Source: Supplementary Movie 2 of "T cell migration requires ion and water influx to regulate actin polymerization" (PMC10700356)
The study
The authors use mouse naive CD4+ T cells to test whether the kinase WNK1, ion transport and water channels play a part in how T cells behave after stimulation with the chemokine CCL21.

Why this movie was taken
It extends tests done under agarose to a 3D collagen-I matrix. Cells from C57BL/6J mice are suspended in the gel with CCL21. Five panels are shown. Top row, left to right: vehicle only, SLC12A2i (bumetanide, blocks the ion co-transporter SLC12A2) and AQP3i (DFP00173, blocks the water channel AQP3). Bottom row: WNKi (WNK463, a WNK kinase inhibitor) at 0.5 µM and at 5 µM; the last space holds only the clock (min:s). Black: cells labelled with CellTrace Violet. Red: propidium iodide, which marks dead cells so they can be excluded. Each frame is a z-projection of a 120 µm confocal stack, taken every 15 s for about 10 min. Scale bar 100 µm.

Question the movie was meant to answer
How do the T cells move in a 3D collagen matrix under each treatment, and does movement differ between treatments?

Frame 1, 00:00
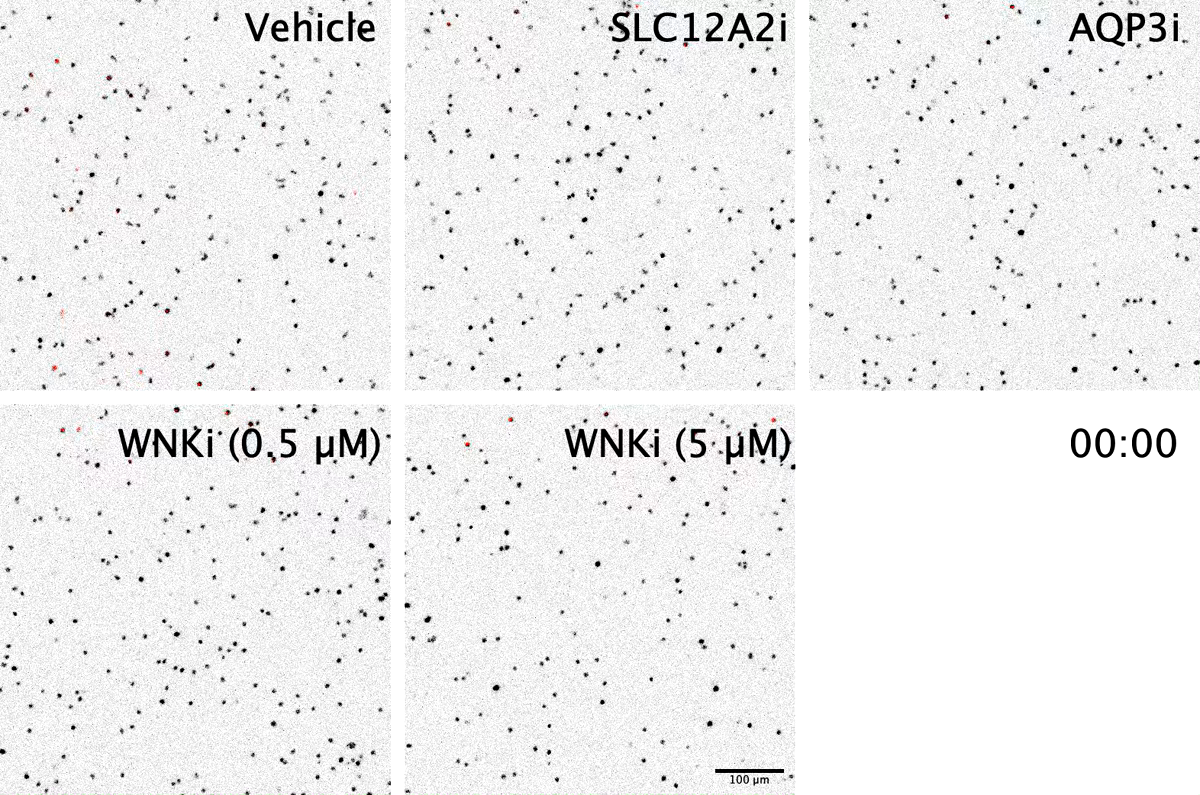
Naive CD4+ T cells, each only several micrometres across, are suspended in a mesh of collagen fibres with CCL21, the chemokine that guides them through lymph nodes. CCL21 acts through CCR7. In other work, this receptor drives Rac-dependent actin growth at the front and myosin contraction at the rear, letting T cells squeeze through 3D matrices with little need for integrin adhesion. WNK1 kinase can, via OXSR1 and STK39, activate SLC12A2, which imports Na+, K+ and Cl-; water follows by osmosis, partly through channels such as AQP3. The experiment blocks this chain at three points. One possibility being tested is that local water entry lifts the membrane off the cortical actin at the front, making room for filaments to grow.

At time zero, CellTrace Violet-labelled cells are scattered singly throughout every gel. About a third of vehicle cells are already elongated, suggesting that CCL21 has polarised them before filming. WNK-inhibited cells are mostly compact and round, especially at 5 µM, where only about one in twenty is elongated, as expected if they polarise poorly; SLC12A2i and AQP3i cells lie between, with about a fifth elongated. Propidium iodide marks roughly one vehicle cell in eleven but almost none in the other gels, too uneven a pattern in a single frame to compare survival. Projection through 120 µm can hide elongation along the depth axis, and one frame cannot show whether any cell is migrating.

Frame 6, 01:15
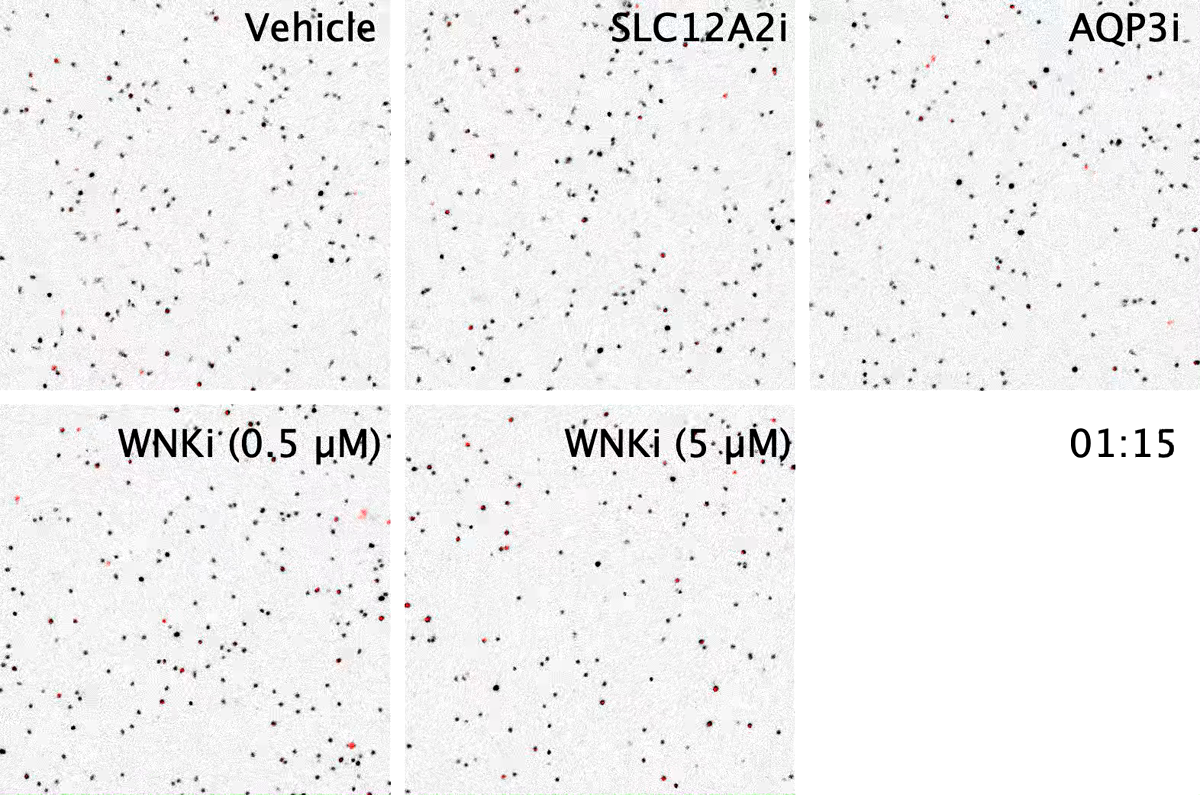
Vehicle T cells are already crawling: over these 75 s more than half leave their starting places, and about a quarter travel more than a cell length (7 µm). The elongated ones do most of the moving, about 11 µm at the median since 00:15 against 2 µm for compact neighbours, so elongation here marks cells with a working front-rear axis. Each advance is probably front extension followed by rear contraction. WNK-inhibited cells remain round and almost fixed in place at both doses, consistent with weak protrusion when WNK signalling is blocked.

The two other blocks already separate. More than a third of SLC12A2i cells shift by at least half a cell length, whereas fewer than one in ten AQP3i cells do. Blocking the water channel thus holds these cells back more than blocking this one ion importer, perhaps because other transporters can still supply the osmotic pull.

Propidium iodide now marks about a fifth of cells at 5 µM WNKi, somewhat fewer at 0.5 µM, and under a tenth in the other gels. The inhibitor-gel signals appear almost together by 00:15, or by 00:45 under AQP3i, while the vehicle count does not change; such a step is more likely a display effect in the first frames than sudden death. Some round, still cells are therefore dead, and only the unmarked ones bear on WNK's role in migration.

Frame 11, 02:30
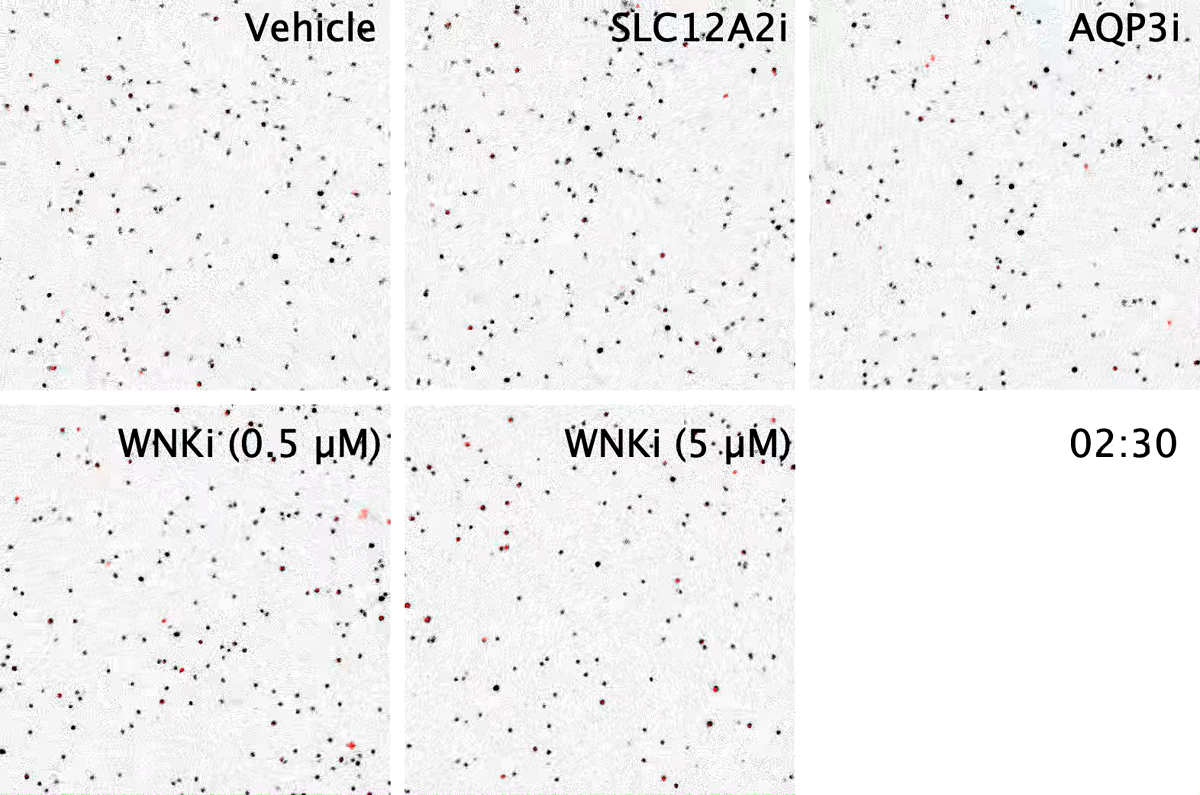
Vehicle T cells keep crawling, so the early shifts were the start of sustained migration: over these 75 s more than half shift by at least half a cell length and about 40% by more than a full one, while compact live cells and propidium iodide-positive cells beside them stay put. Those fixed neighbours rule out gel drift as the main cause. Movers share no obvious heading, which fits CCL21 mixed through the gel raising motility (chemokinesis) rather than guiding cells along a gradient; in other work, uniform CCL21 also makes naive T cells polarise and wander randomly (PMC10562802).

WNK-inhibited cells remain round and nearly stationary at both doses, including many without propidium iodide, so death alone cannot explain the arrest; probably they fail to build or sustain a leading edge. SLC12A2i cells behave much more like vehicle, with nearly half shifting visibly, whereas more than nine in ten AQP3i cells hold their places. Other ion routes may partly compensate for blocked SLC12A2, while water entry may have fewer alternatives. Propidium iodide labelling barely changes, giving no sign of a new wave of death.

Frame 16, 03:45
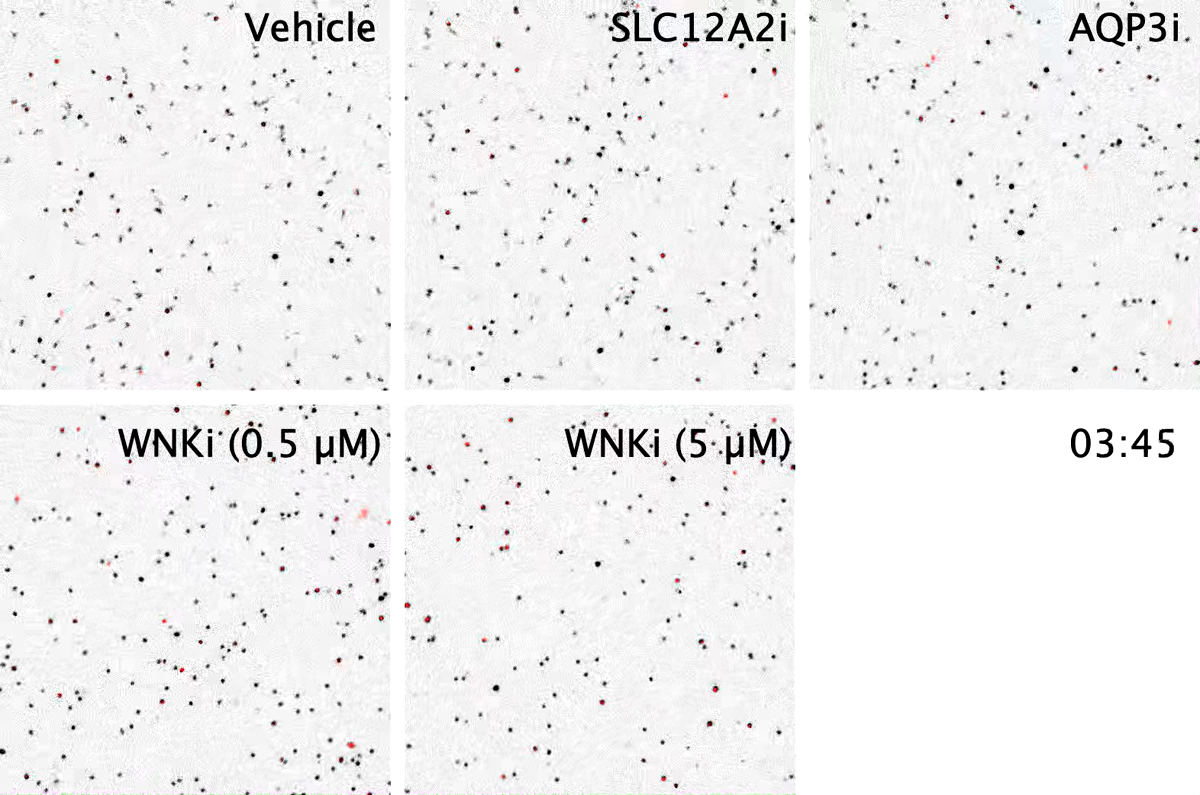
Vehicle T cells continue to migrate through the collagen: about half shift by at least half a cell length over these 75 s, while several round, dense cells keep exactly the same positions. The population is therefore split, probably between cells that have a working front-rear axis and cells that have not polarised or are held by the mesh.

SLC12A2i cells still crawl in nearly the same proportion, so most can run the protrusion cycle with SLC12A2 blocked, probably by drawing on other ion importers. Under AQP3i fewer than one cell in ten moves that far, but those few are polarised, elongated cells that advance slowly, so the block restrains motility without abolishing polarity in every cell. One guess is that reduced water entry slows extension of the front.

WNK-inhibited cells stay round and in place at both doses, with no sign of recovery. Propidium iodide labelling is essentially unchanged, so the persisting arrest is not accompanied by visible new death.

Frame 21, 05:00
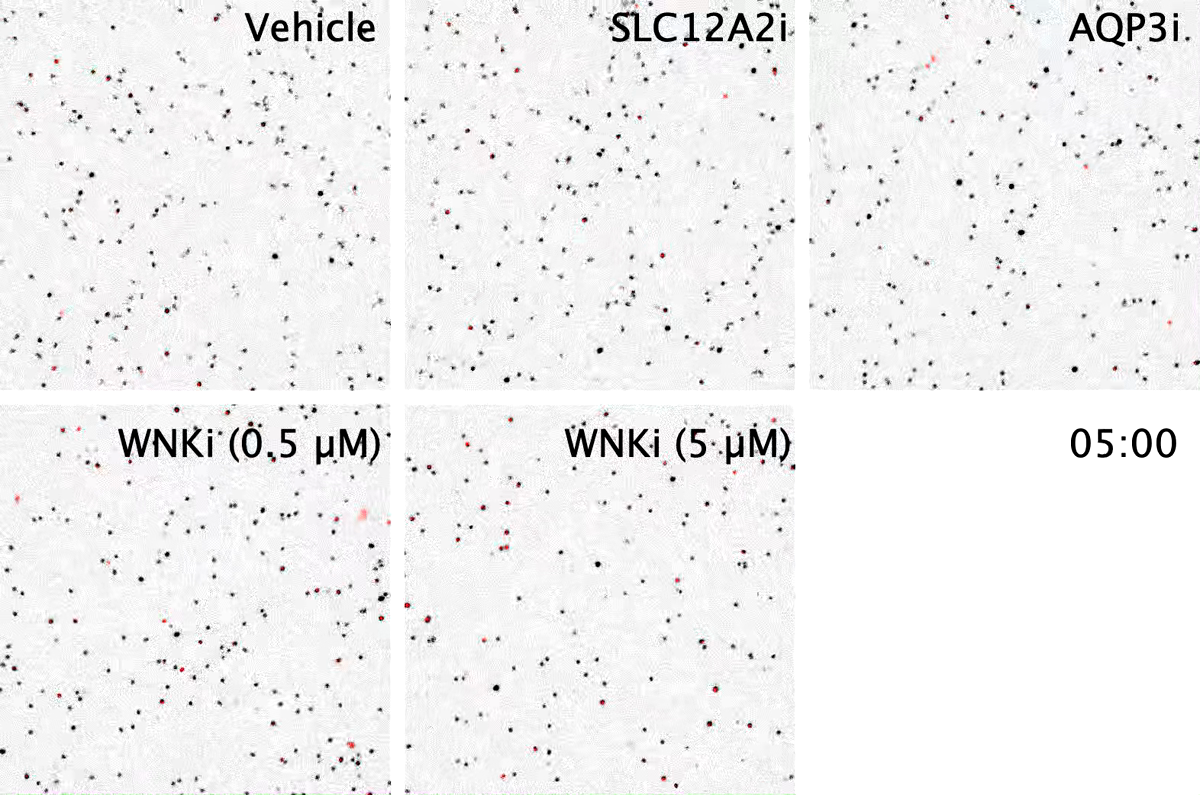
Vehicle T cells are still migrating at five minutes. About half again take new positions relative to the fixed round cells over this interval, so their cycles of front extension and rear retraction have not run down. With CCL21 throughout the gel, CCR7 is probably still driving actin growth, although receptor activity is not measured here.

The difference between the two milder treatments holds. SLC12A2i cells relocate almost as often as vehicle cells, whereas about nine in ten AQP3i cells keep their places, with only a few shifting by half a cell length or more. Bumetanide-treated cells may draw on other ion importers, while blocking AQP3 may limit water entry whichever transporter sets up the osmotic pull; in other work DFP00173 does lower the water permeability of naive CD4+ T cells, in which AQP3 is the most highly expressed aquaporin (PMC11845700). Differences between single gels could also contribute.

WNK-inhibited cells stay compact and in place at both doses. Slow crawling should have accumulated into visible displacement by now, so this looks like near-arrest. Propidium iodide labelling remains essentially steady.

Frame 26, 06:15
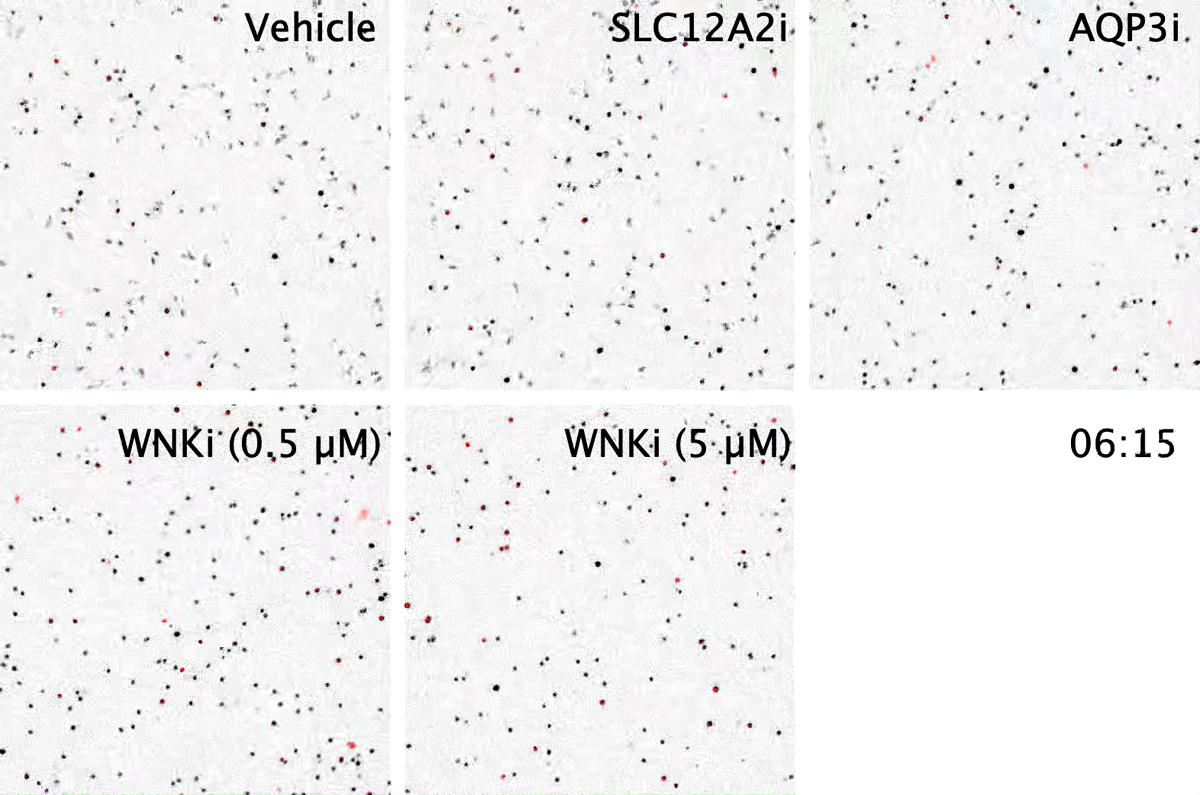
Vehicle T cells keep crawling: nearly half shift by at least half a cell length over these 75 s, while dense round cells among them stay fixed. About a third of the vehicle population is elongated, against one in ten AQP3i cells and fewer at 5 µM WNKi, so the most motile population is also the most polarised. Each cell is too small here to resolve its leading edge, and the collagen fibres are not visible, so how cells fit themselves into the mesh remains unseen.

SLC12A2i cells also continue to deform and travel, beside a large stationary group. AQP3i cells mostly hold their positions, and only a few per cent shift visibly. That fits water entry through AQP3 mattering even when other transporters can supply ions, but differences in dose effectiveness or cell preparation could look the same.

WNK-inhibited cells remain round and immobile at both doses. Steady propidium iodide labelling persists on the same still cells. Faint signals among SLC12A2i cells from about 05:15 hop between neighbouring, moving cells instead of staying with one, so they are probably colour carried over by the video rather than cells losing membrane integrity.

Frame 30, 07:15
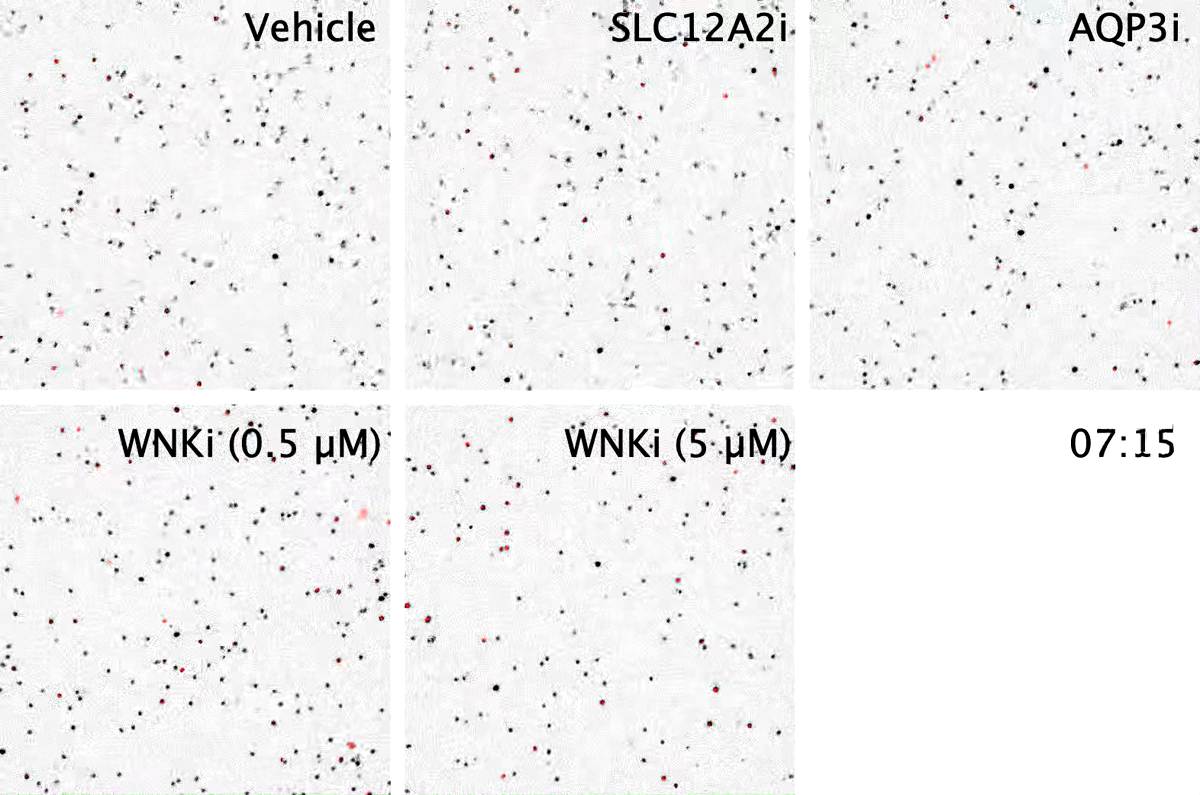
Vehicle T cells are still migrating after seven minutes: about two in five change place by half a cell length or more in this last minute relative to fixed dense neighbours, showing that they can repeat the crawling cycle well beyond a first step. Over a quarter still have elongated bodies, as expected of cells that keep a front-rear axis between steps.

SLC12A2i cells again include clear movers, about a third of them, whereas AQP3i cells keep almost the same arrangement, with only a few per cent shifting visibly. That persistence suggests stronger restraint under AQP3i, perhaps because water crosses the membrane too slowly to support front extension, though neither water flux nor actin is visible here.

WNK-inhibited cells remain round and in place at both doses, many without propidium iodide. No wave of new labelling appears, so the arrest still looks like lost motility rather than spreading death.

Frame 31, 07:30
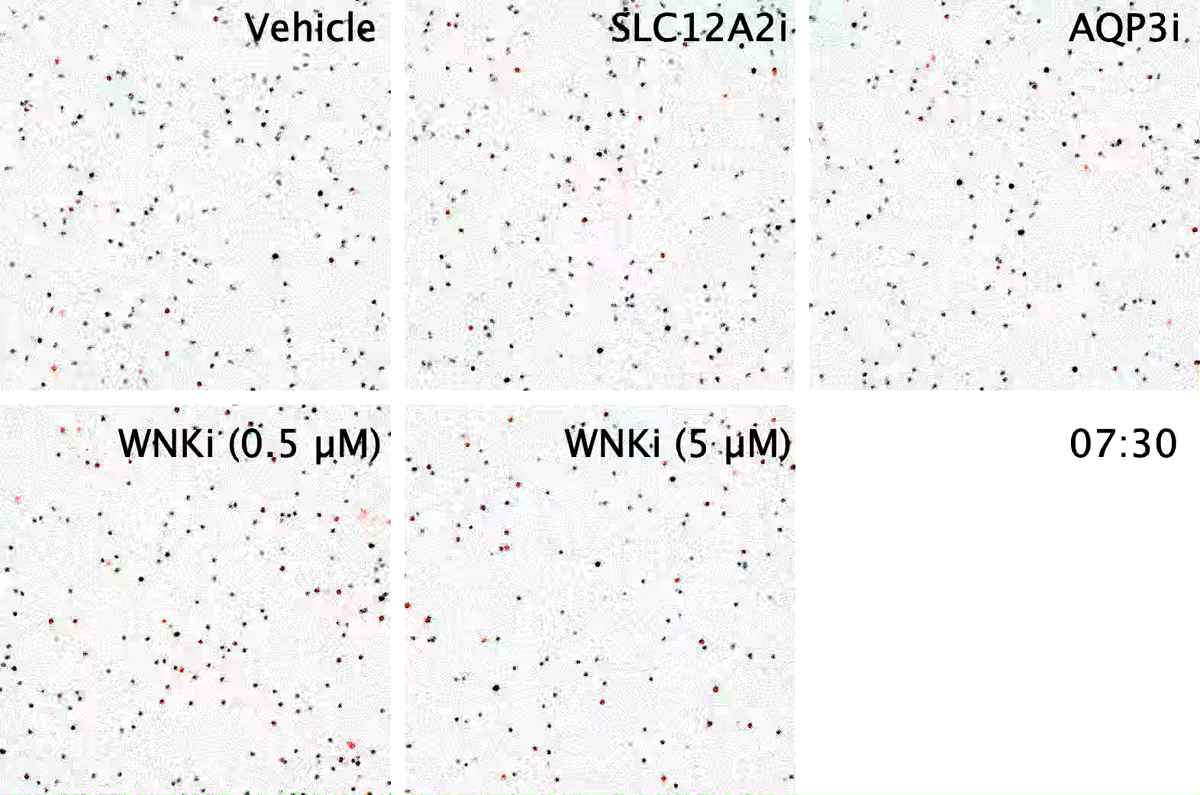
AQP3i cells stay almost entirely in place over these 15 s: dense and paler cells alike keep the same arrangement. This supports the restraint seen earlier, although 15 s alone would reveal only fast movers. In the same step about a quarter of vehicle cells and a tenth of SLC12A2i cells vacate their positions, so the fast crawlers remain concentrated where the ion and water route is open or only partly blocked; some of this apparent step may be the video catching up with cells that moved slightly earlier.

The picture refreshes in all five gels at once, dead cells included, and in this sharper view the populations still differ in shape. Nearly a third of vehicle cells and slightly fewer SLC12A2i cells are elongated, about half that share under AQP3i and about one in twenty at 5 µM WNKi. Vehicle elongation therefore reflects polarised cell bodies and not just video smear, and WNK inhibition is associated with its loss.

WNK-inhibited cells hold their positions at both doses, so the near-arrest does not depend on reading shape. The faint propidium iodide signals that had wandered among SLC12A2i cells disappear with the refresh, confirming that they were not dying cells; elsewhere there is no convincing new death.

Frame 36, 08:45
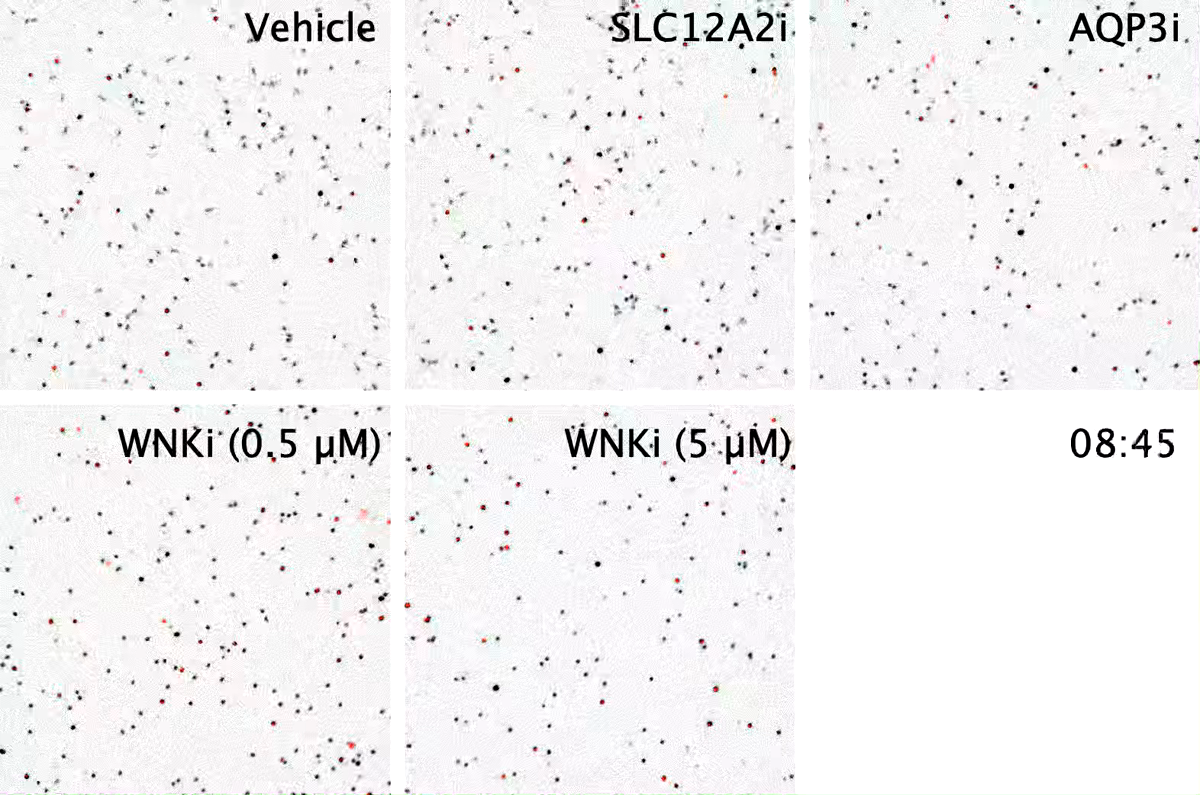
Vehicle T cells are still crawling after almost nine minutes: over these 75 s about half shift visibly, typically by a cell length or less and by about 12 µm in the fastest tenth, in differing directions, while dense neighbours keep their places. Nearly a third are elongated, just as at 07:30, and in this movie the elongated cells are the ones that travel most, so polarity and motility persist together.

SLC12A2i cells include a similar or slightly smaller share of such movers. About one in twenty AQP3i cells shifts this far, so motility there looks strongly reduced but not abolished.

WNK-inhibited cells remain in near-arrest at both doses, without convincing new propidium iodide labelling. In other work, WNK1 loss also raises T-cell adhesion through the integrin LFA-1, but blocking integrins in vivo did not restore the speed of WNK1-deficient T cells (PMC13760500). Collagen I does not supply LFA-1's ligand ICAM-1, so excess adhesion is probably not the main brake here; weak protrusion remains the likelier guess.

